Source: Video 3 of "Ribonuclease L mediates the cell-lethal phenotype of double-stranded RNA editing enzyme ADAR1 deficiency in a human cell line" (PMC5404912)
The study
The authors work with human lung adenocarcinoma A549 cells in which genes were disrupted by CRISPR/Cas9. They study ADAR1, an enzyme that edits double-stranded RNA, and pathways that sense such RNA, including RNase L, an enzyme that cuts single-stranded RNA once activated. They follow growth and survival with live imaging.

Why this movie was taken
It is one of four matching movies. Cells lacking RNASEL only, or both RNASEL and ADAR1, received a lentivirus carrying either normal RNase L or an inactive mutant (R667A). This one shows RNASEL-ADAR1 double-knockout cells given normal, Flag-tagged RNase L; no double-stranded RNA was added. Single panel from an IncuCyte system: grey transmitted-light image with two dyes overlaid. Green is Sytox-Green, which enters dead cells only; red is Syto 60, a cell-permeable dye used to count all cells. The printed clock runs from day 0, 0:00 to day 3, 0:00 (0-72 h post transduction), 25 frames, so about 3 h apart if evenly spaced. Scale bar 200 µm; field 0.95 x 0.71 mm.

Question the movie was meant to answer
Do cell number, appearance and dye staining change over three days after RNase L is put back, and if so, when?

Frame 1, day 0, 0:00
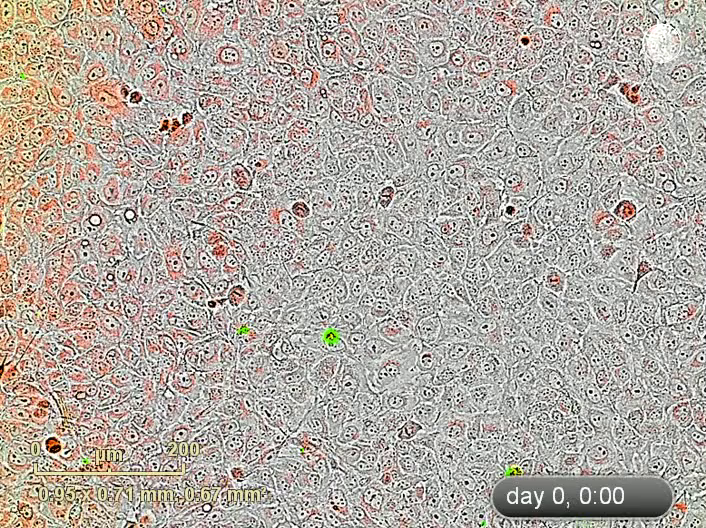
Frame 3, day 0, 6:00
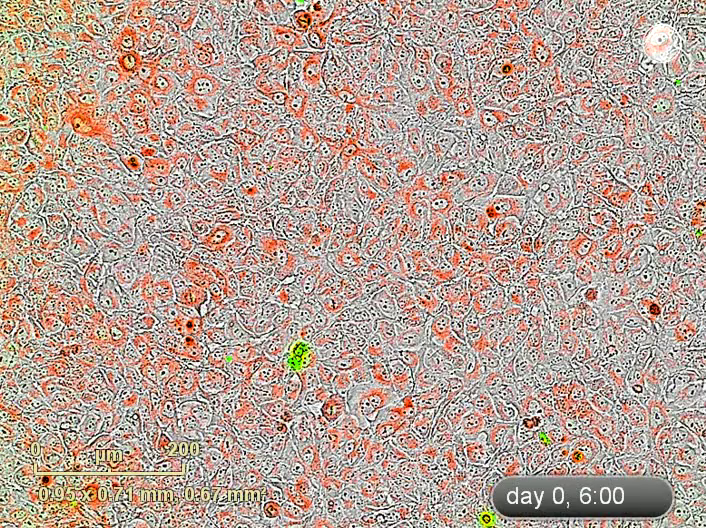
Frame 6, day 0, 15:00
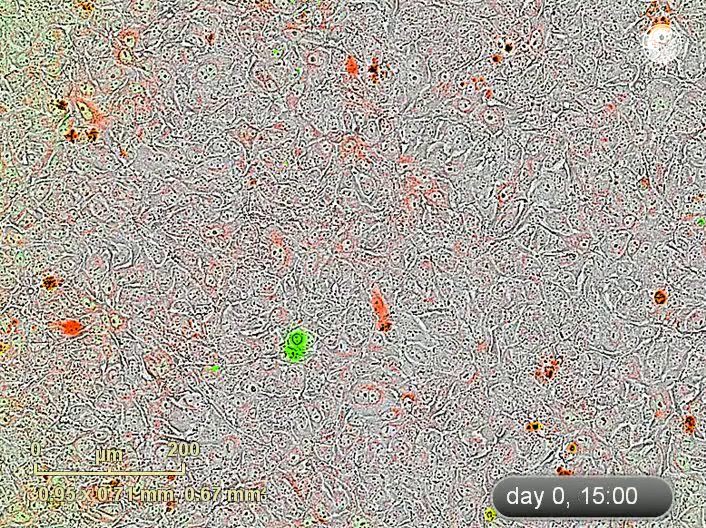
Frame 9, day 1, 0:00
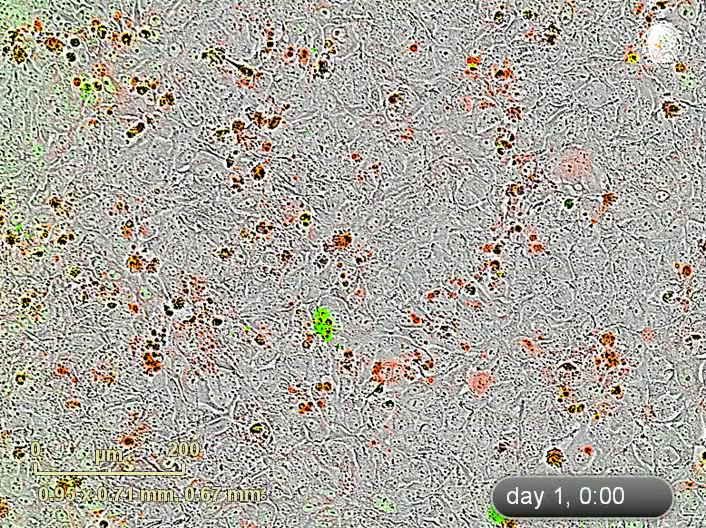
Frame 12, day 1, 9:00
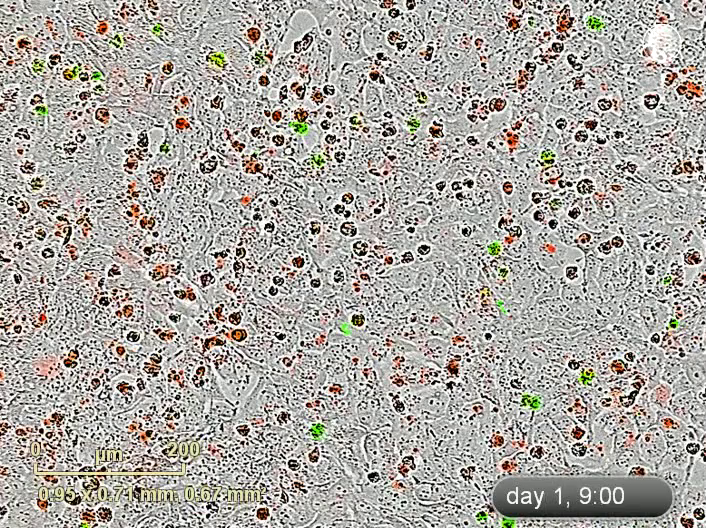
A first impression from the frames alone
Living cells abruptly lose Syto 60 hours before mass death. Frames: perinuclear Syto 60 rises by 3-6 h, then falls sharply between 9 and 12 h while cells stay flat, joined and nucleated. The earlier notes record that matching R667A cells hardly change in this interval. Known: Syto dyes bind nucleic acids, and active RNase L cuts ribosomal RNA. Inference: the drop may be an early live-cell sign of RNase L activity, about 18 h before rounding becomes widespread. Dye efflux, mitochondrial depolarisation, bleaching, background correction or unequal dye loading could also cause it. The fall comes early for newly made lentiviral protein, so protein carried in with the virus stock is another possibility.

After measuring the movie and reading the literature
Living cells dim early, before RNase L kills them
In one movie of human cells lacking ADAR1 that got working RNase L back, a dye staining the cytoplasm faded by about 70% between 6 and 15 hours while most cells were still flat and joined, much faster than in three matching control movies; why it fades was not tested.

RNase L cuts single-stranded RNA once double-stranded RNA has been sensed. In A549 cells lacking both RNASEL and ADAR1, giving back working RNase L kills the sheet over two to three days. Do the living cells change earlier?

The limits come first. There is one field for the rescued double knockout and one per control, in display overlays. No replicate, raw intensity, RNA or protein measurement exists for 6-15 h, so cause cannot be tested here.

What is seen is clear. Syto 60 fills the cytoplasm by 3-6 h in every well. In the rescued double knockout it drops from 0.84 of peak at 9 h to 0.46 at 12 h and 0.29 at 15 h. At 9-12 h, 42 of 42 tiles fall, while dead-cell green covers under 0.2% of the field. Four of four large cells followed by eye dim while flat and nucleated. At 12 h the three controls hold 0.89-0.93; none of the three shows the early fall. So the pattern fits a need for active enzyme plus ADAR1 loss.

The first reader's wording needs trimming. The fall takes 6-9 h. Controls fade too, reaching half at about 26-33 h depending on the measure. First fragments appear about 18-24 h, so the lead over first deaths is nearer 6-12 h than 18 h.

Some measurements lean the other way. Automatic tracking matched only 5 of 167 peaks, with 2 of 5 below 0.7. The fastest control tiles (half by 11-13 h) overlap the slower main tiles, and red in the left-edge strip falls more in the main movie. Both ADAR1-null wells start dimmer. Display rescaling is nevertheless unlikely: new cells at 15-18 h match the earlier maximum and the dark floor is level, though the 12 h frame alone would not prove it.

Why the dye leaves is open. RNase L strips cytoplasmic poly(A)+ RNA in this cell line, within hours and before apoptosis. But mRNA is a small share of RNA (established knowledge), and the paper's gels keep 28S and 18S bands, with non-specific breakdown even without RNase L. Mitochondrial potential, uptake or efflux fit equally. Carried-over and new protein cannot be told apart.

The paper uses the dye only to count cells, and its survival curve is flat through this window. Nearest known is PMC9651596; what is left as new is a live dye time course in one ADAR1-null rescue.

Verdict: a real early fading in this one movie, of a known kind, mechanism untested.

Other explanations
1) Early dying-cell physiology downstream of RNase L (mitochondrial depolarisation, efflux, lower uptake). For: SYTO dyes are cationic (established knowledge) and the stain is perinuclear. Against: nothing specific; not separable from RNA loss. 0.40. 
2) Well-to-well difference in dye, density or illumination. For: one field per condition; ADAR1-null wells peak lower; left-edge strip mean falls more in main. Against: DKO + R667A has the same low peak yet keeps 0.91 at 12 h versus 0.46. 0.17. 
3) Display rescaling, background subtraction, focus. For: at 12 h the brightest peak is only 113. Against: cells of 183-193 at 15-18 h, level floor, smooth texture. 0.05. 
4) Bleaching, dye depletion or crowding as the cause of the difference. For: it may explain the slow fade in 3 of 3 controls. Against: schedule shared. 0.03. 
Timing: carried-in protein versus new protein is undecidable. Virus stock was HEK293T medium; the blot has no time course.

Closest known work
Nearest opened: PMC9651596 (passages): in A549, RNase L activation by poly(I:C) lowers cytoplasmic but not nuclear poly(A)+ RNA by FISH. Same enzyme, cell line and compartment; differs in added dsRNA, fixed cells, specific RNA probe, ADAR1 present. Left as new: only the live Syto 60 time course in an ADAR1-null rescue without added dsRNA, in one field, cause untested. 
PMC8177694 (passages): RNase L decay and export block hours before apoptosis in A549, lentiviral WT/R667A rescue; no general live dye. 
PMC7008361 (passages): live RNase L-dependent bodies about 261 min after poly(I:C), activity needed; different readout. 
PMC13095223 (passages): cytoplasmic decay represses transcription, disrupts nucleoli; different readout. 
PMC3599614 (passages): SYTO 13 is toxic in long neuron imaging; dye caution only. 
PMC8289853 (passages): dead-cell dyes disagree; not about live SYTO loss. 
SYTO loss as an early apoptosis sign is a recollection; three searches returned no such paper, so it is an untested lead that would make the finding more ordinary.

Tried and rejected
Gain, offset and focus artefacts: unlikely, with the 12 h frame alone not decisive. Bleaching: not for the difference; possible for the slow fade. Loss through a few dying cells: rejected, 42 of 42 tiles fall and green area is below 0.2%. RNase L over-expression alone: not seen in RNASEL KO + WT. ADAR1 loss alone: not seen in DKO + R667A. Automatic tracking: failed, 5 of 167 matched. Dark-blob death score: uninformative for onset. Left-edge strip mean: not a clean background gauge, yet it counts against. Searches for a live RNA dye with RNase L or RNase-induced SYTO loss: none found.

